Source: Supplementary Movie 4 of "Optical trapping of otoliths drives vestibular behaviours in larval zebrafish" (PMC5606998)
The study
The authors focus an infrared laser (1064 nm optical trap) on the utricular otoliths, the roughly 55 µm ear stones used to sense gravity and motion, in living zebrafish larvae held still. They ask whether force on the otoliths can stand in for real movement, and film the tail and eyes.

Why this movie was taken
It compares traps on one ear or both. A 6-day-old nacre mutant larva (one fish) is held dorsal side up in agarose with the tail freed, and filmed in greyscale by the tail camera; head at the top, tail pointing down. No fluorescent reporter is described. Title cards separate three parts, all at 600 mW: Part 1, trap on the lateral edge of the right otolith (ROlat); Part 2, medial edge of the left otolith (LOmed); Part 3, both together. The protocol gives a 1 s trap with 9 s between trials. Frame interval and scale are not given; whether the image is mirrored is not stated.

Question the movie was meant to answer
What, if anything, does the tail do before, during and after each trap, and how do the three conditions compare?

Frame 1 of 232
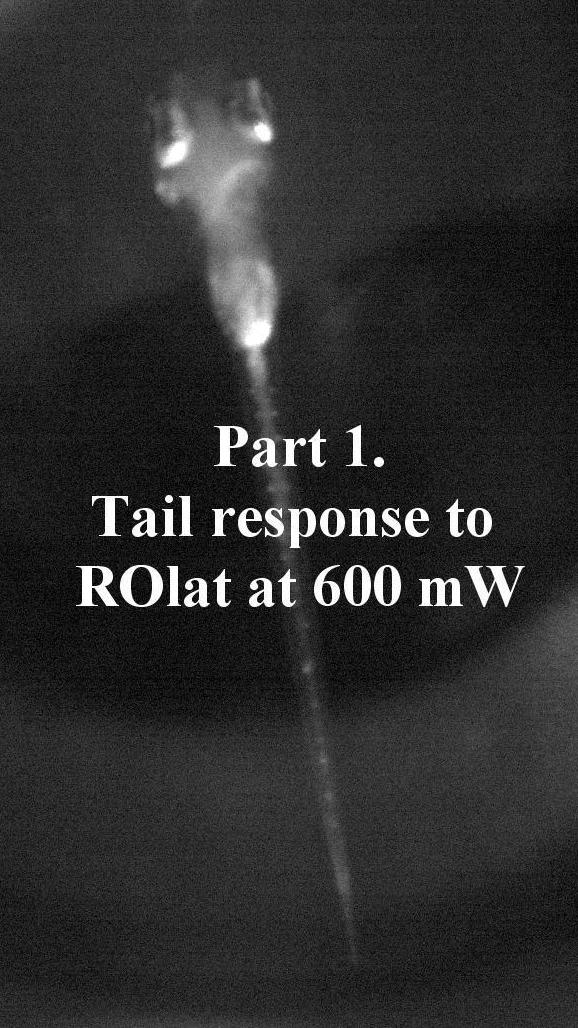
This is a vestibular reflex arc running from ear to tail in a live 6-day-old larva. In each ear the utricular otolith rests on a patch of hair cells. When the head tilts or accelerates, the dense stone lags and shears their bundles, opening mechanotransduction channels on hair cells of the matching orientation. From other work, the utricle is the main vestibular sensor at this age because the semicircular canals are still too small to work well. Its afferents drive hindbrain vestibular neurons, whose descending pathways reach spinal motor circuits and the axial muscle that bends the tail; other branches move the eyes.

The trap should apply force to the stone while the head stays still, so any reliably timed tail bend would point to the otolith signal. If each stone is drawn toward its trapped edge, ROlat and LOmed would push both toward the fish's right, so Part 3 can ask whether the brain adds the two ears together.

The larva appears to be at rest: behind the eyes and swim bladder the freed tail extends almost straight, in line with the trunk, with no bend suggesting one-sided muscle contraction. One title frame cannot show stillness or whether the trap is on, so this posture serves only as a provisional baseline.

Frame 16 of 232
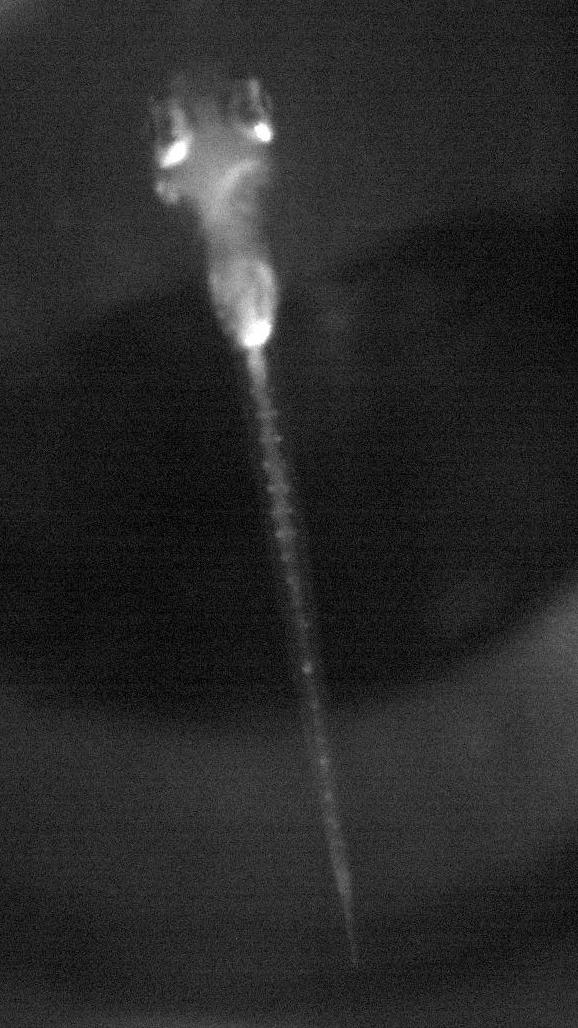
The larva's tail motor system is quiet, and the trap is off. The first live frame shows the trunk and tail on the same line as the image under the title card, from swim bladder to tip, so neither side's axial muscle is visibly shortened. The title card lay over a single held image, so the stretch from frame 1 to 15 does not demonstrate rest over time; the real baseline only begins here.

Resting otoliths are not necessarily silent inputs: in other vertebrates utricular afferents fire spontaneously. In larval zebrafish many vestibulospinal neurons nonetheless receive this input without spiking at rest, and can fire tonically once driven (PMC10241381). A straight tail fits that state, with spinal motor neurons on both sides below the level needed for a bend. Larvae at this age also swim in separate bouts, so a pause is expected. This stillness belongs to the period before the ROlat trap and is not a failure to respond.

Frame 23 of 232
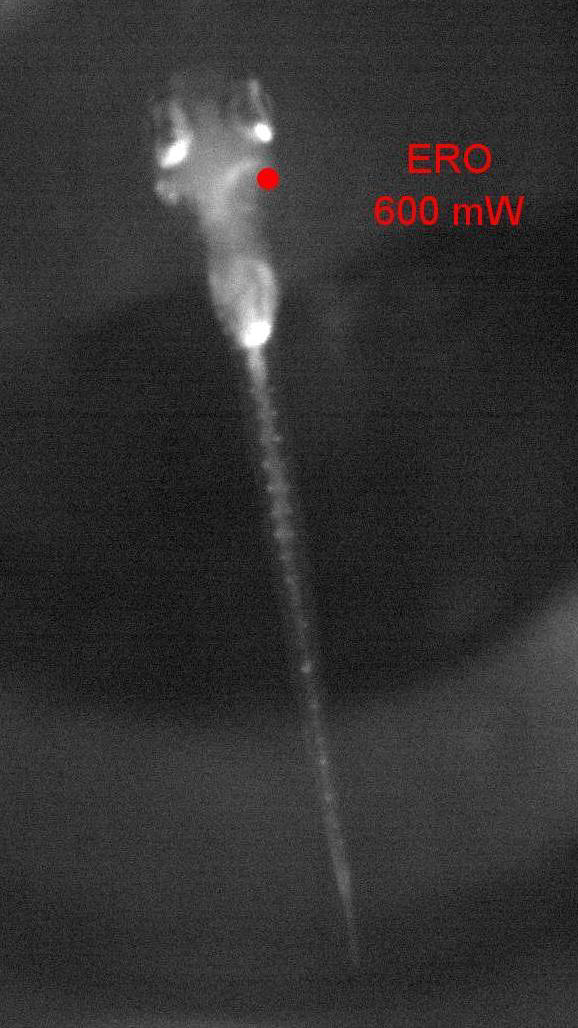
The right ear is now being stimulated, and the tail is just beginning to answer. The trap marker appears beside the right ear, labelled ERO, probably "external right otolith", the ROlat condition, and the arena brightens with infrared in the same frame, so the laser is really on. The tail was still through frame 22. At frame 23 the mid-tail has moved very slightly to the fish's left while the tip has not followed and lags to the other side. The marker puts the fish's right on the viewer's right.

The trap is probably pulling the right stone outward, deflecting bundles on the underlying hair cells. From other work, these transduce within a millisecond or less, and the signal then crosses afferent, hindbrain and spinal synapses. A first mid-tail shift within a frame of onset, roughly 60 ms, leaves time for that path. Axial muscle has probably begun to shorten on the left while water drag holds the thin tip back. The shift is tiny, so the next frames must show it grow.

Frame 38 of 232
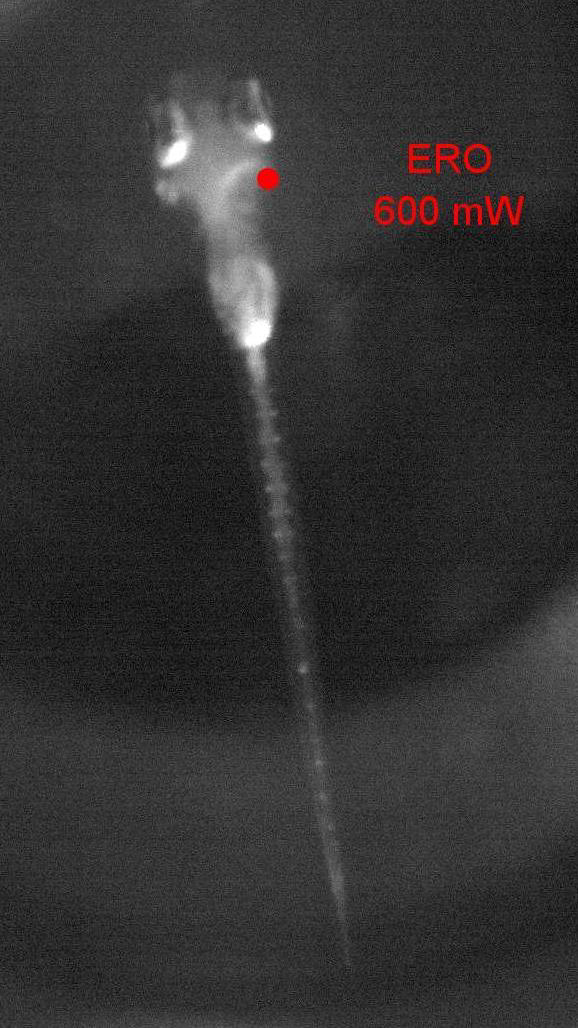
The tail motor system has now responded, but weakly: soon after onset the tail shifts slightly to the fish's left, away from the trapped ear, and holds there while the trap stays on. The head and swim bladder stay put while displacement grows toward the tip, so this is a shallow bend of the free tail rather than drift of the animal.

A quick small step followed by a plateau suggests a sustained change in left-right muscle tone. It lacks the alternating beats of a swim bout or the large C-bend of an escape. Probably, afferents excited by outward pull on the right stone recruit vestibular pathways that favour left axial muscle, perhaps with less drive on the right. If the brain reads this as a right-side-down roll, the bend could be part of a postural correction.

Spontaneous movement or local infrared heating could also contribute; return of the tail at trap offset would strengthen the link.

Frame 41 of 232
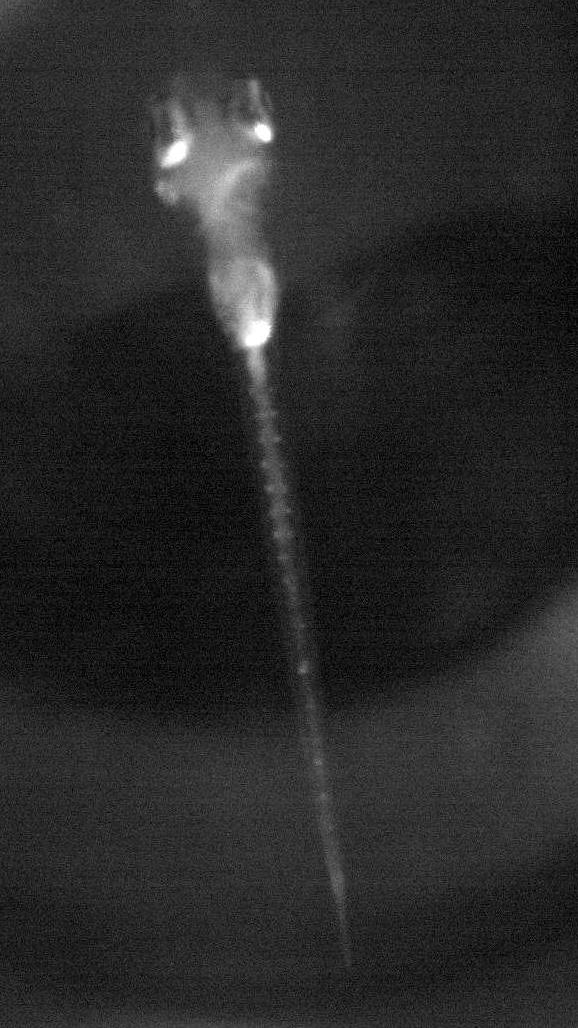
The right ear has only just been released, and the tail still holds its bend to the fish's left. The trap marker disappears after frame 38, but the arena's infrared glow stays on through frame 40 and is gone at frame 41, so the laser was on for about two frames longer than the label says. The tail's unchanged line across frames 39 and 40 is therefore part of the trap response, not a bend that outlasts the force. Head and trunk also stay put.

At frame 41 the tail has barely begun to move, with no rebound or swim beat, which is expected for a single frame of release. The freed stone should drift back as its elastic attachments relax, and afferent firing should then fall toward its resting rate. Left axial muscle tone should decay with it if the bend is a held postural response; a tail that stays put would instead point to a spontaneous shift or passive resetting.

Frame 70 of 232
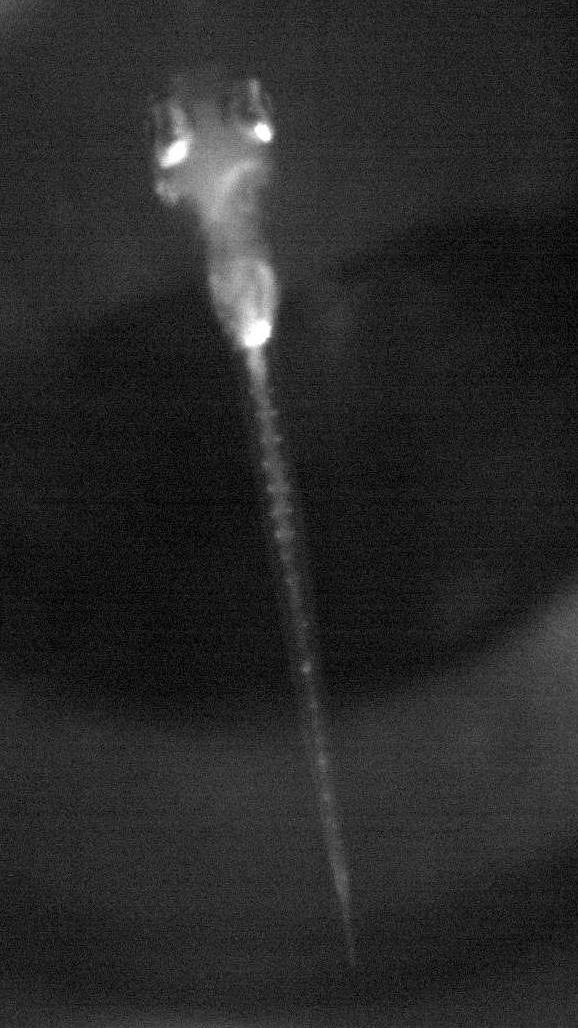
The tail relaxes back toward the fish's right, the side from which it was displaced during the trap. The return starts within a frame or two of release at frame 41 but is slow: half of the bend is gone by about frame 53, and about 70% by frame 70, while the head and swim bladder stay fixed. The rear tail never snaps back or crosses its pre-trap line. If the trap lasted 1 s, the half-time is roughly 0.7 s.

A return that begins with release weakens the idea of a lasting passive reset and favours a postural bend maintained by the force. Probably, vestibular afferent drive falls once the stone is released and left axial muscle tone decays gradually, with tail elasticity restoring the line. Slow recoil of the stone or a slow decline in hindbrain activity could set this pace; water drag alone would hardly slow such a small movement that long.

No swim beats appear, so the release did not trigger a bout. One small trial still cannot exclude a spontaneous shift or local heating.

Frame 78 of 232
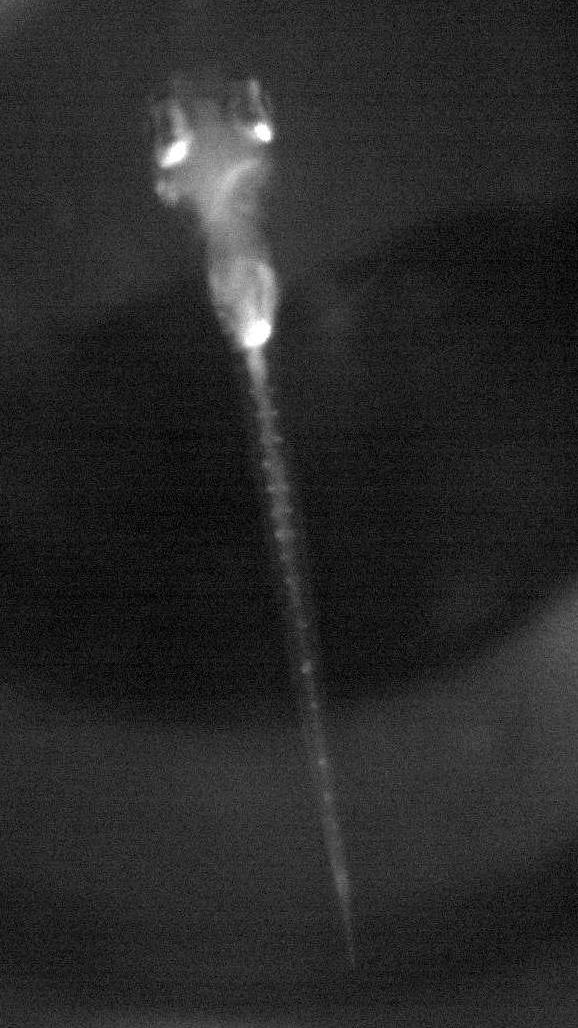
The larva's tail has almost settled and its motor system is quiet. From frame 70 to 78 the reflective spots and tip move hardly at all, with no swim beat or rebound, and the head stays fixed. The tail rests slightly to the fish's left of its pre-trap line, with about a quarter of the bend remaining.

The recovery has flattened rather than continuing at a steady rate, which makes slow slippage of the tail or body a weaker explanation for the earlier shift. If the trap lasted 1 s, it has been off for about 2 s. Probably the freed stone is near its rest position and utricular afferents are back near their spontaneous rate, while a little left axial tone, or a slightly different passive resting angle, remains; none of these is visible here. This calm also gives a useful reference: a step that starts with the trap and exceeds this stillness would be hard to dismiss as drift.

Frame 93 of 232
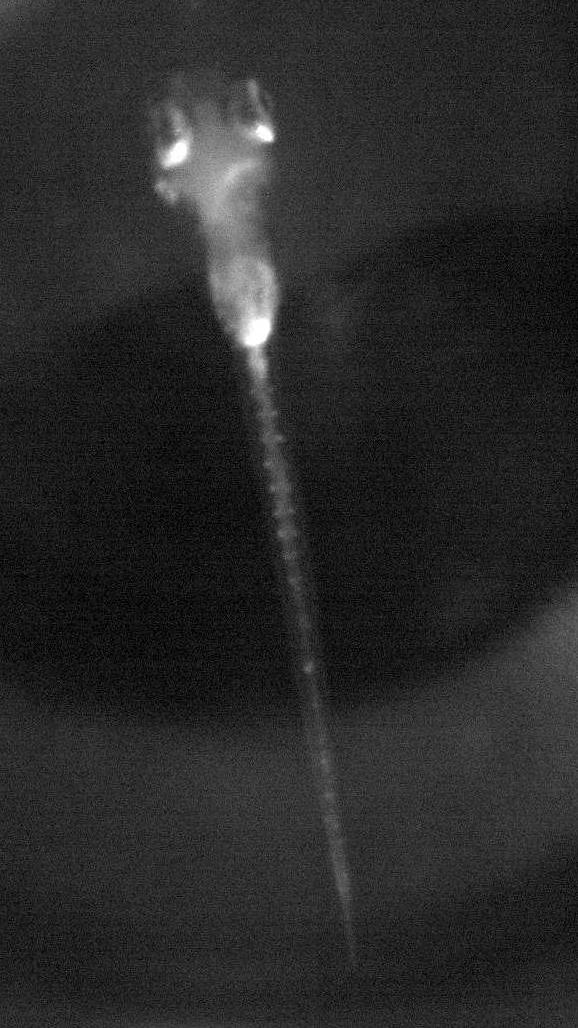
The larva is about to be tested through the other ear. Part 2 (LOmed) opens as a separate trial, with the tail almost straight and no trap on. The title card sits on a single held image, so the unchanging tail up to frame 92 is not evidence of rest; frame 93 is the first live view, and there the rear tail already lies slightly further toward the fish's right than in that image. The time between trials is unknown, so Part 2 needs its own live baseline rather than the calm at frame 78.

Medial force should draw the left stone toward the fish's right, as ROlat probably did for the right stone. In the larval zebrafish utricle, lateral-down tilt activates most hair cells, and medial-down tilt only those at the lateral edge (PMC9772181). An inward pull may therefore mainly lower left afferent firing. If the brain compares the ears, the tail should again bend to the fish's left, perhaps more weakly.

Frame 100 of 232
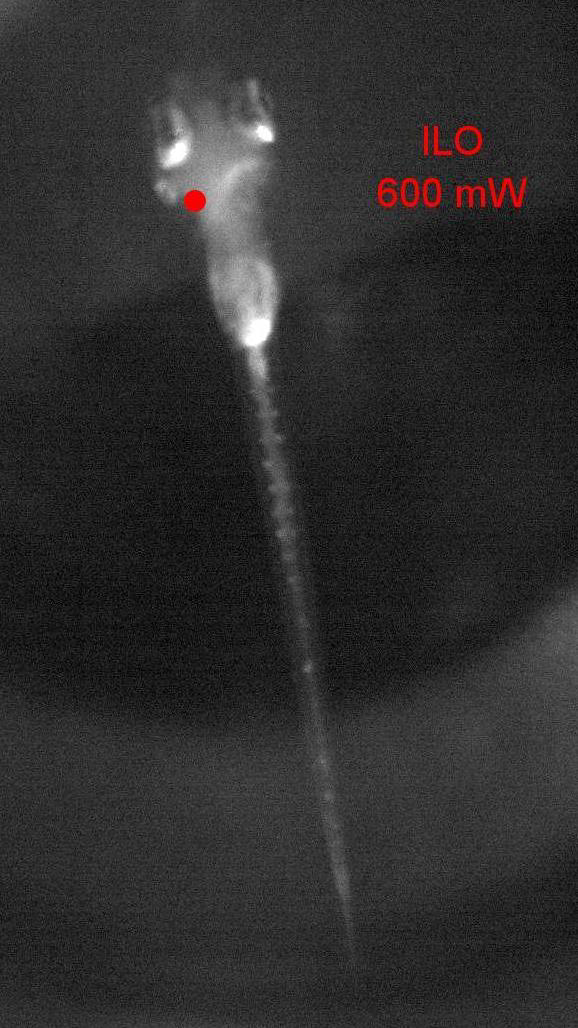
The left ear is now being stimulated, but this time the larva was not fully still beforehand. The rear tail drifts slightly to the fish's right over frames 94 to 97, then flicks right at frame 98 and back left at frame 99, while the right eye gives a small jolt. The marker and the arena's infrared glow appear together at frame 100 beside the left ear, labelled ILO, probably "internal left otolith", the LOmed condition. The tail is then slightly left of its earlier line, but that continues the flick at 98–99 and so cannot be credited to the trap.

The flick is probably spontaneous head or trunk muscle activity, since no stimulus was present. The medial pull is probably drawing the left stone toward the midline. If that mainly lowers left afferent firing, the left vestibular nuclei should lose drive and, through commissural inhibition known in other vertebrates, release those on the right, giving an imbalance like that of ROlat.

This trial can also test heating: a response set simply by which ear is warmed should mirror to the fish's right, whereas one set by force direction should again go left.

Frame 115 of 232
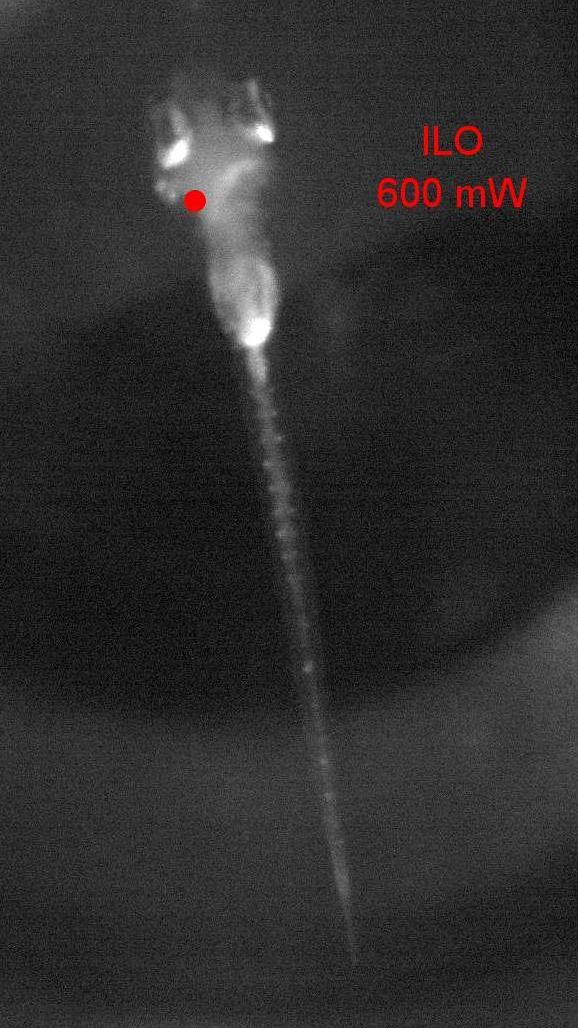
The left ear has now been trapped for 16 frames, and the larva gives no held tail bend. Instead, small brief flicks toward the fish's left interrupt a tail that otherwise returns to its pre-trap line: one at frame 106 and another at 113–114, each recovering within a few frames. The right eye jolts as each begins. They recur about every seven to eight frames and continue the one seen before onset, so they look like an ongoing rhythm rather than a response to the trap. It could come from jaw or breathing movements, or from weak trunk twitches; nothing here identifies the muscle.

In Part 1 the bend was established within a few frames, so reflex delay cannot explain its absence. Medial pull probably reduces left afferent firing, and a drop from a modest resting rate may carry less signal than excitation, leaving the imbalance below the threshold for sustained axial muscle tone. A smaller force on the medial edge is an alternative.

The missing mirror-image bend argues against simple ear-side heating, although heating may differ between edges.

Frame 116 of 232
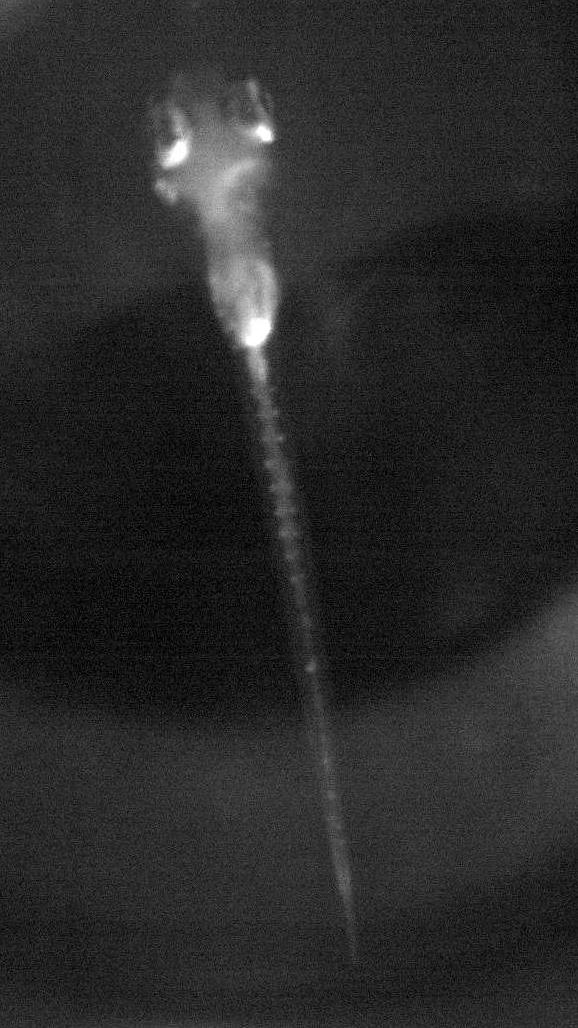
The left ear has just been released, and the tail is starting to move to the fish's right. Marker and infrared glow are both gone at frame 116. The front and middle of the tail have shifted to the right of their line just before the trap, while the tip has not yet moved away from it. That pattern resembles the first frame of the ROlat response, with the direction reversed, and it is opposite to the small leftward flicks seen during this trap. Probably right axial muscle has begun to shorten nearer the trunk and water drag is holding the thin tip back.

The freed stone has probably only begun to recoil. If medial pull had lowered left afferent firing, release could let it rebound, giving a brief left-ear excitation that would favour a bend to the fish's right, away from that ear. One frame cannot show how large the movement will be, but its start within about 60 ms of release makes a link to the trap plausible.

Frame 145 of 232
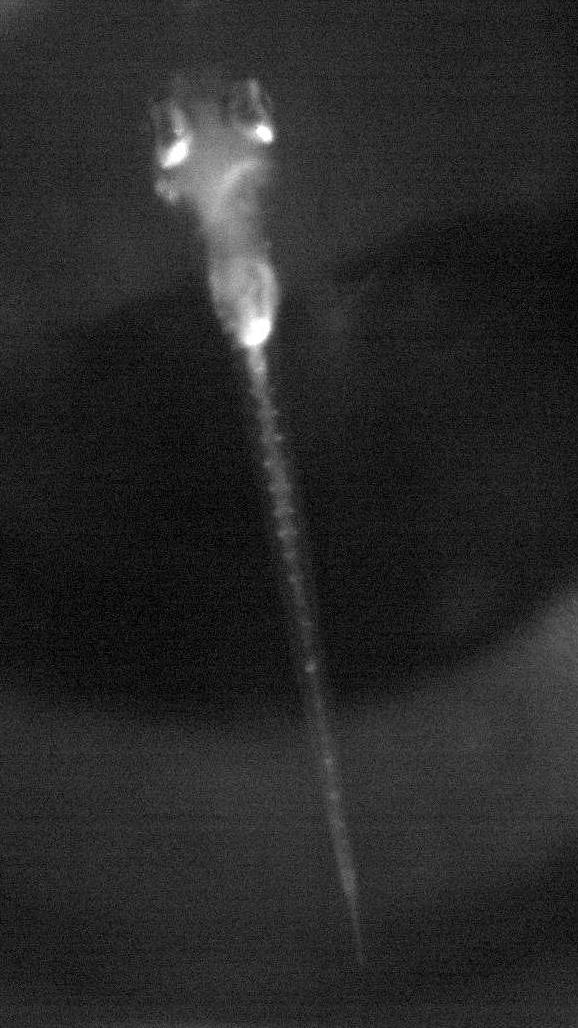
The larva makes a strong off-response: on release of the left ear its tail swings to the fish's right, away from that ear. The swing is fully developed at frames 117–118, two to three frames or roughly 0.15 s after the trap ends, and rotates the tail by about 1.5°, more than twice the ROlat bend and in the opposite direction. It grows toward the tip while the head stays in place. The tail then relaxes back toward the left, losing about two thirds of the displacement by frame 145. The same small flicks recur every six to eight frames during this relaxation, and both eyes also jump at frame 121.

The tail did not hold a leftward bend during the trap, and the swing carries it far beyond its pre-trap line, so recoil of a hidden bend cannot account for it. Right axial muscle must have been driven. Probably left afferents suppressed by the medial pull fire in a rebound burst when the stone springs back outward; that transient should favour a bend away from the left ear, as ROlat did from the right. A central rebound from altered vestibular balance is an alternative. The much smaller flicks already present make a chance twitch less likely, though one trial cannot exclude it.

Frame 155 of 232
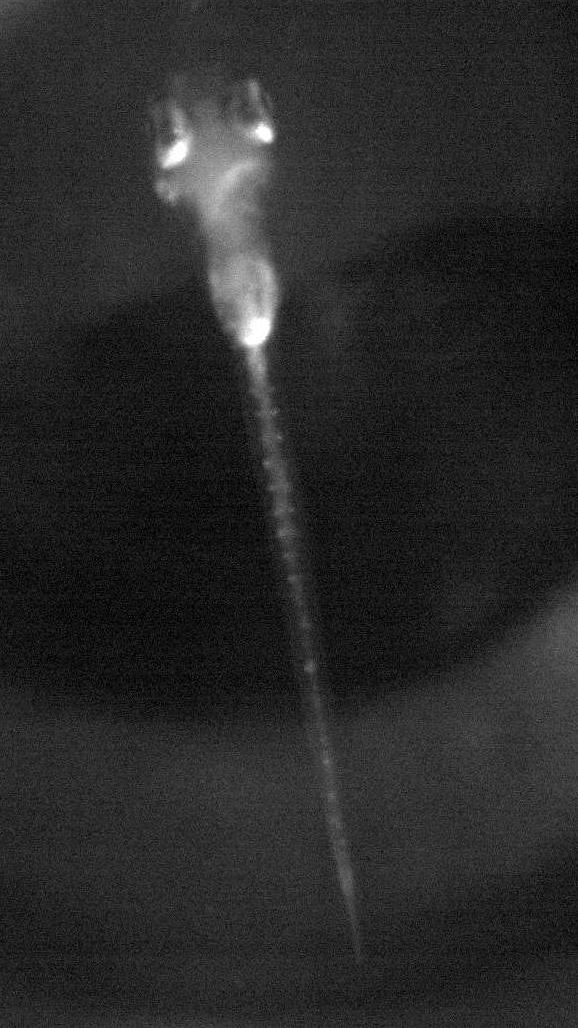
The larva's tail keeps a small displacement to the fish's right after the off-response, and its motor system is not fully quiet. From frame 145 to 155 the rear tail hardly drifts, but small flicks recur around frames 147–148 and again at 154–155, with jolts of the eyes. No full swim bout develops.

If the trap lasted 1 s, it has been off for about 2.4 s. The large rightward movement was therefore brief, while the background rhythm seen before, during and after the trap carries on. That persistence separates the two: release triggered the swing, whereas the flicks belong to the larva's state in this trial, perhaps jaw or breathing movements or weak motor activity. Part 1 showed no such rhythm, so the two trials were made in somewhat different motor states.

Part 3 can now test summation: if LOmed gives a subthreshold leftward drive, trapping both ears should bend the tail further left than ROlat alone.

